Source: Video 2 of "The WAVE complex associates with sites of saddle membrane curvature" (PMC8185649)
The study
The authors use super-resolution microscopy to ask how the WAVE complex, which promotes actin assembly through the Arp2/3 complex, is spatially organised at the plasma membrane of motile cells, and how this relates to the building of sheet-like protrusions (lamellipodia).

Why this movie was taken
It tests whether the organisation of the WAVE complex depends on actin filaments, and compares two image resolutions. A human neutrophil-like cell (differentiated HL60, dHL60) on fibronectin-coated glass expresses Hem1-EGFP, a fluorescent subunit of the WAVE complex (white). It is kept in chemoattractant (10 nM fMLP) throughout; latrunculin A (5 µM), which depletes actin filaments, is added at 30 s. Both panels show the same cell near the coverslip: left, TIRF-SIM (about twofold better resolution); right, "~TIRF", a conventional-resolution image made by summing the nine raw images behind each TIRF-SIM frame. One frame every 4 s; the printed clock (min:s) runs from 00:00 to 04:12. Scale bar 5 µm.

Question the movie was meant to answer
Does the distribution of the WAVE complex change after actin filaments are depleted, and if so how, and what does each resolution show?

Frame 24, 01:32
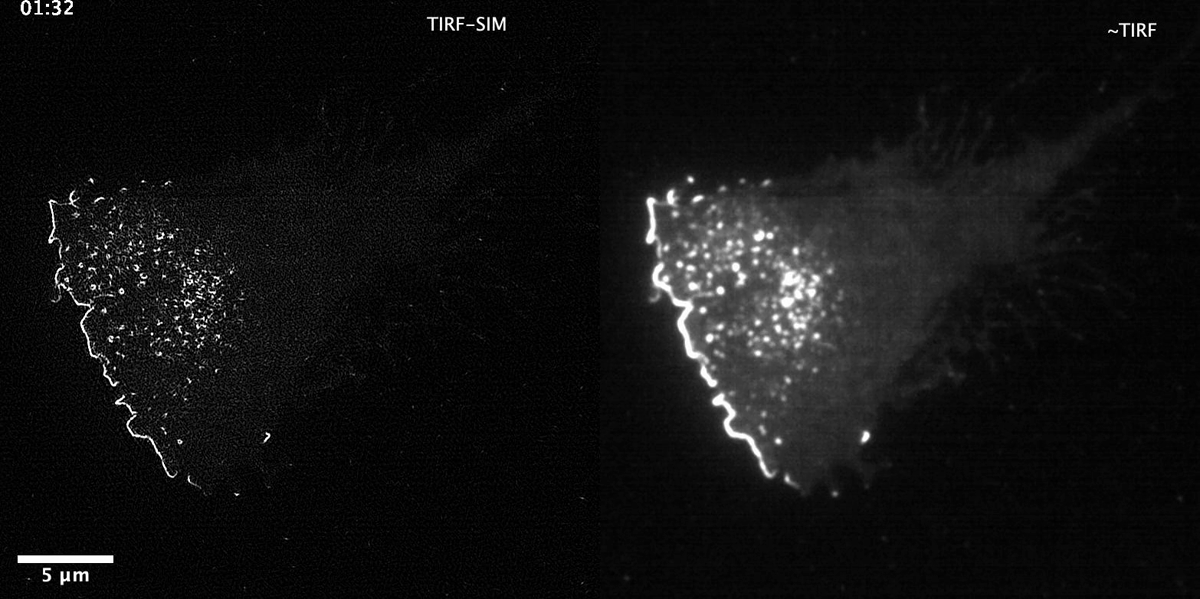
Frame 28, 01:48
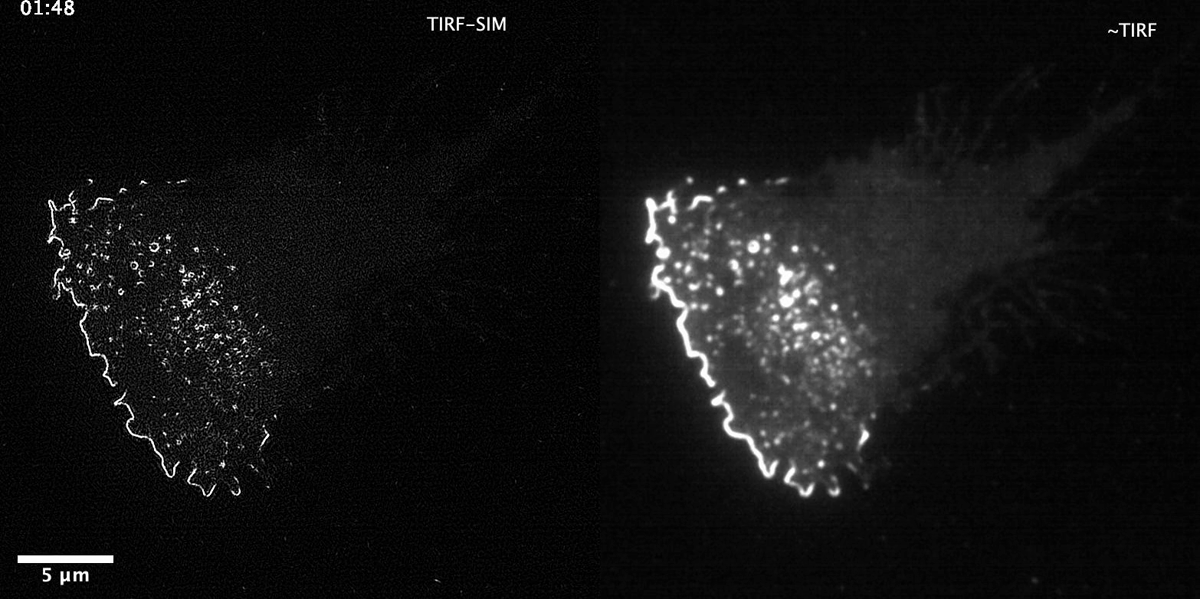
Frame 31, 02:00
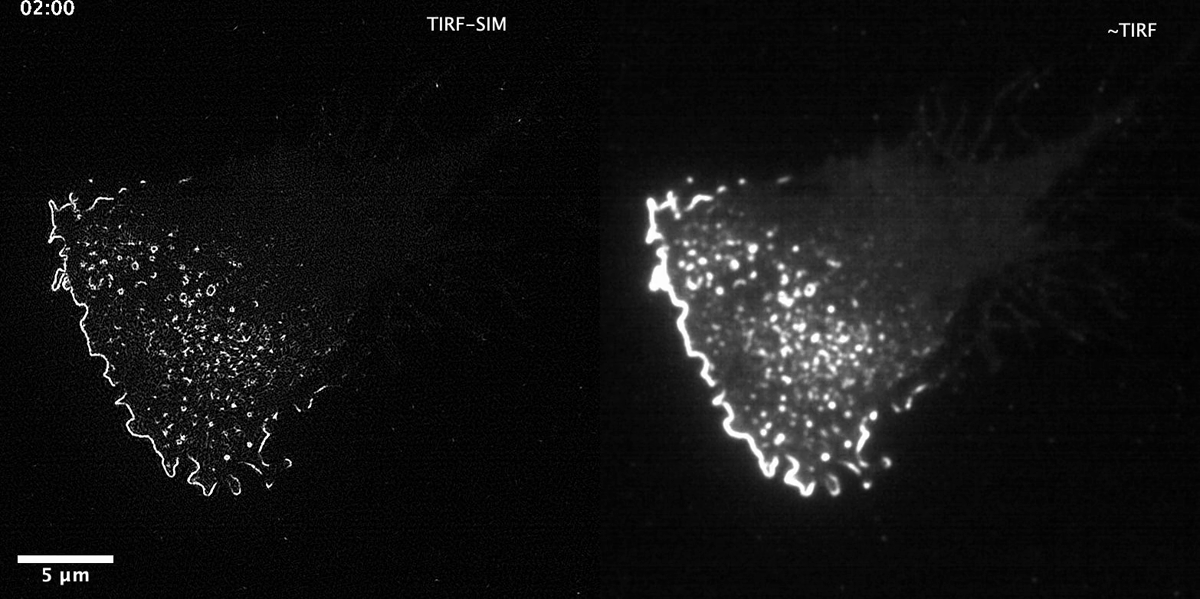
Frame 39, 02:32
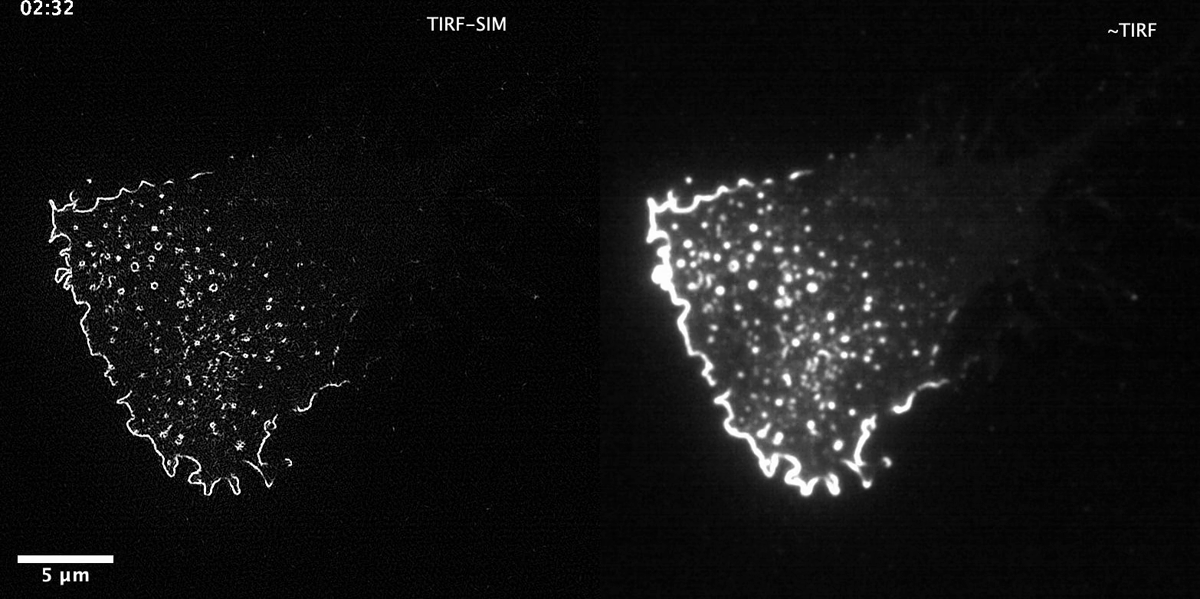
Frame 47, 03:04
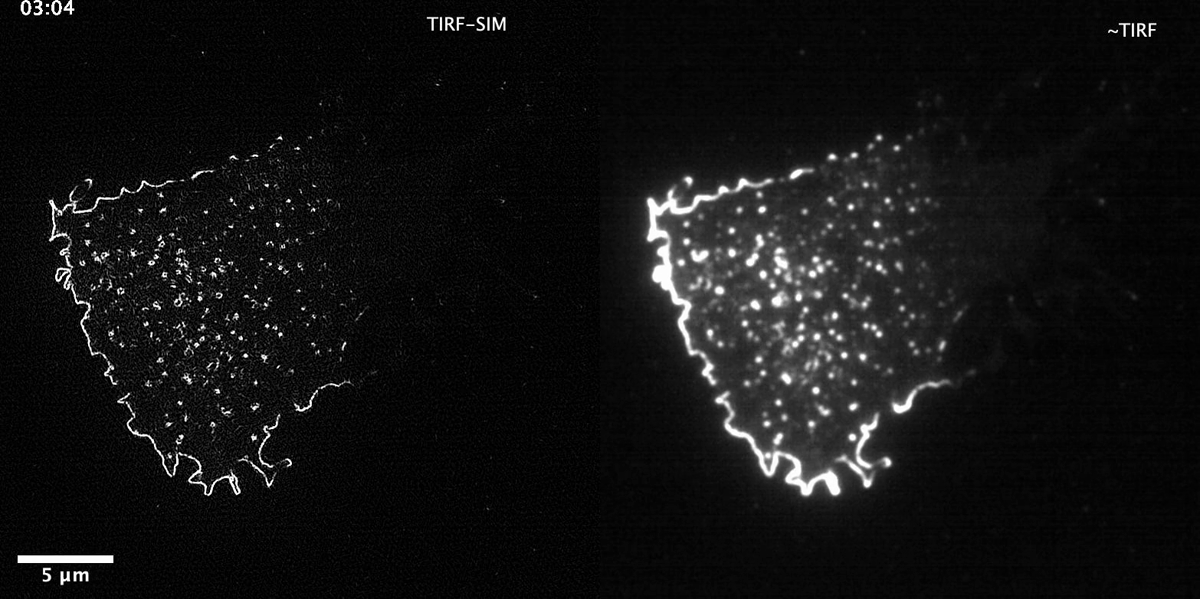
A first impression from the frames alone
Individual WAVE assemblies open into wide rings and tighten back to spots without filaments being resupplied. The frames and notes show an upper ring about 0.5 µm across shrinking to a spot by 02:00, a central spot opening to a similar ring by 01:56 and tightening by 02:28, and another widening by 02:36 and gone by 02:44. Several C-shaped or incomplete loops are visible in the upper front around 02:08-02:36. This is more than a static ring of preferred size: one assembly can change diameter. I infer that WAVE lines a membrane neck that widens and narrows, or that WAVE is recruited at the rim while the centre is cleared. C shapes could be rings being assembled or broken open.

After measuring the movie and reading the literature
A few WAVE rings change size without actin
In one cell given a drug that removes actin filaments, three rings of the actin-promoting WAVE complex visibly changed width over seconds to minutes while most rings kept nearly the same size; what changes them was not tested.

Three WAVE rings in one latrunculin-treated cell change size, but the mechanism cannot be settled: the movie has no membrane or actin channel, the intensity test does not separate the models, and no other movie opened securely repeats the event.

What is seen. An upper ring goes from 415 to 260 nm, reopens to 341 nm and shrinks to about 150 nm by 03:20; at 02:00 it is a narrow ring, not a spot. A central ring is already 347 nm wide when first seen, reaches about 440 nm and is still a 333 nm ring at 02:28. A third narrows to 238 nm, opens as a C shape to 450-588 nm, becomes a 385-470 nm ring and is lost by 02:44. A neighbour stays at 232 ± 17 nm, so focus, drift and reconstruction do not explain the changes. Rings link between frames in 59% of cases against 3% by chance, but the last steps of the second and third rings are insecure.

How general. Only 3 of 72 tracks change by more than 100 nm; the median range is 35 nm against 19 nm noise. Wide rings occur almost only from 92 to 168 s, yet of four wide tracks just one ends small. No complete spot-to-wide-to-spot cycle was followed. The reader's title therefore describes exceptions.

What causes it is untested. WAVE signal rises with diameter with a measured exponent of 0.51 (0.35-0.68). Noise lowers this value: the true exponent is nearer 0.75, and proportional recruitment is not excluded. I withdraw the idea that WAVE crowds as rings tighten. In the membrane-labelled movie, 16 of 27 hollow tracks lie over a clear membrane-dye dip, though small spots show the opposite and channel bleed-through is possible; diameter and dip are only weakly linked. One larger gap carries a WAVE arc on part of its edge. I infer, at about even odds, that WAVE lines membrane openings, some of which change width.

What is already known. The source paper proposes necks (Fig 4), shows the static size spread (Figs 2D, S2, S4B), prints an arc and a large C shape from this very cell (Fig 2B) and plots WAVE at closing endothelial holes (Fig 5). I found no plot or statement of one actin-free ring's diameter over time, nor one elsewhere. What remains new is a small dynamic detail: three rings, one cell. Fast imaging with membrane and actin labels and raw intensities would decide it.

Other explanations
1. WAVE assembly/disassembly changes the ring without a moving neck: about 25%. For: after noise correction signal may scale nearly with circumference (true slope about 0.75; proportionality not excluded; cross-section 0.97), and C passes through arcs. Constant total signal looks unlikely for the pooled tracks (expected measured slope about 0.2 before noise attenuation; observed 0.51), but not for ring A alone. Not separable from rim recruitment at a moving neck.
2. Neighbouring assemblies merging, fragmenting or replacing one another: about 20% for the larger steps, about even for the ends of B and C (158 and 161 nm jumps). Against for the continuous stretches: median steps 35-38 nm, linking 59% versus 3%.
3. Defocus, reconstruction or display scaling: about 5%. Against: control D stays at 232 ± 17 nm, no drift, hollow B and C in ~TIRF. Local tilt of one ring's membrane out of the TIRF plane is not excluded.
4. 'Spot' is a small ring below resolution: likely for late A; untested.
5. Residual actin drives tightening: untested here. It can act together with any rival. Fixed latrunculin B cells lack phalloidin above the randomised control (Fig S1D), but this movie has no actin channel and the window is 1-2.5 min after drug.

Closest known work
Nearest: PMC8185649 (source, opened). Same: actin-free WAVE rings, proposed necks, broad sizes, WAVE at closing holes. Left as new: only that 3 individual nanorings in its Video 2 change diameter over time, not stated or plotted in what I read.
PMC5154761 (Veltman et al. 2016, opened at passages): SCAR rings edge PIP3/Ras patches in Dictyostelium; macropinocytic cups close by rim constriction; SCAR stays at patch edges in 1 µM latrunculin A but is lost at 5 µM. Differs: micrometre cups whose walls are built by actin, and loss at the dose used here.
PMC7054752 (caveolar necks; abstract only, not opened): membrane funnels flatten and undergo fission/fusion; no WAVE.
PMC13213987 (bleb-base invaginations; abstract only, not opened): transient invaginations; no WAVE rings.
Six searches returned no paper tracking single WAVE nanoring diameter; the search matches titles and abstracts only.

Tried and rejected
WITHDRAWN from my first draft: (a) 'WAVE density along the rim rises as rings tighten'. Positive density-versus-1/diameter correlation in 14/15 tracks is what diameter noise alone gives even with proportional signal (12.9 of 15 expected at true slope 1, 14.3 at 0.75). (b) 'Wide early rims mostly tighten': 1 of 4 tracks. (c) V3 dip of '0.33-0.58' for the 12-frame ring: the range is 0.27-0.58. (d) V3 as a partial repeat: >100 nm candidates are edge or crowded.
Other: first detector misses large rings; its size distribution and within-track slope (0.02) were set aside, though its cross-section slope (0.98-1.02) agrees with proportional signal; its 59%/3% linking comparison is kept. Checks failed or gave no result. Pure chance replacement for continuous stretches and whole-field focus/drift: rejected.

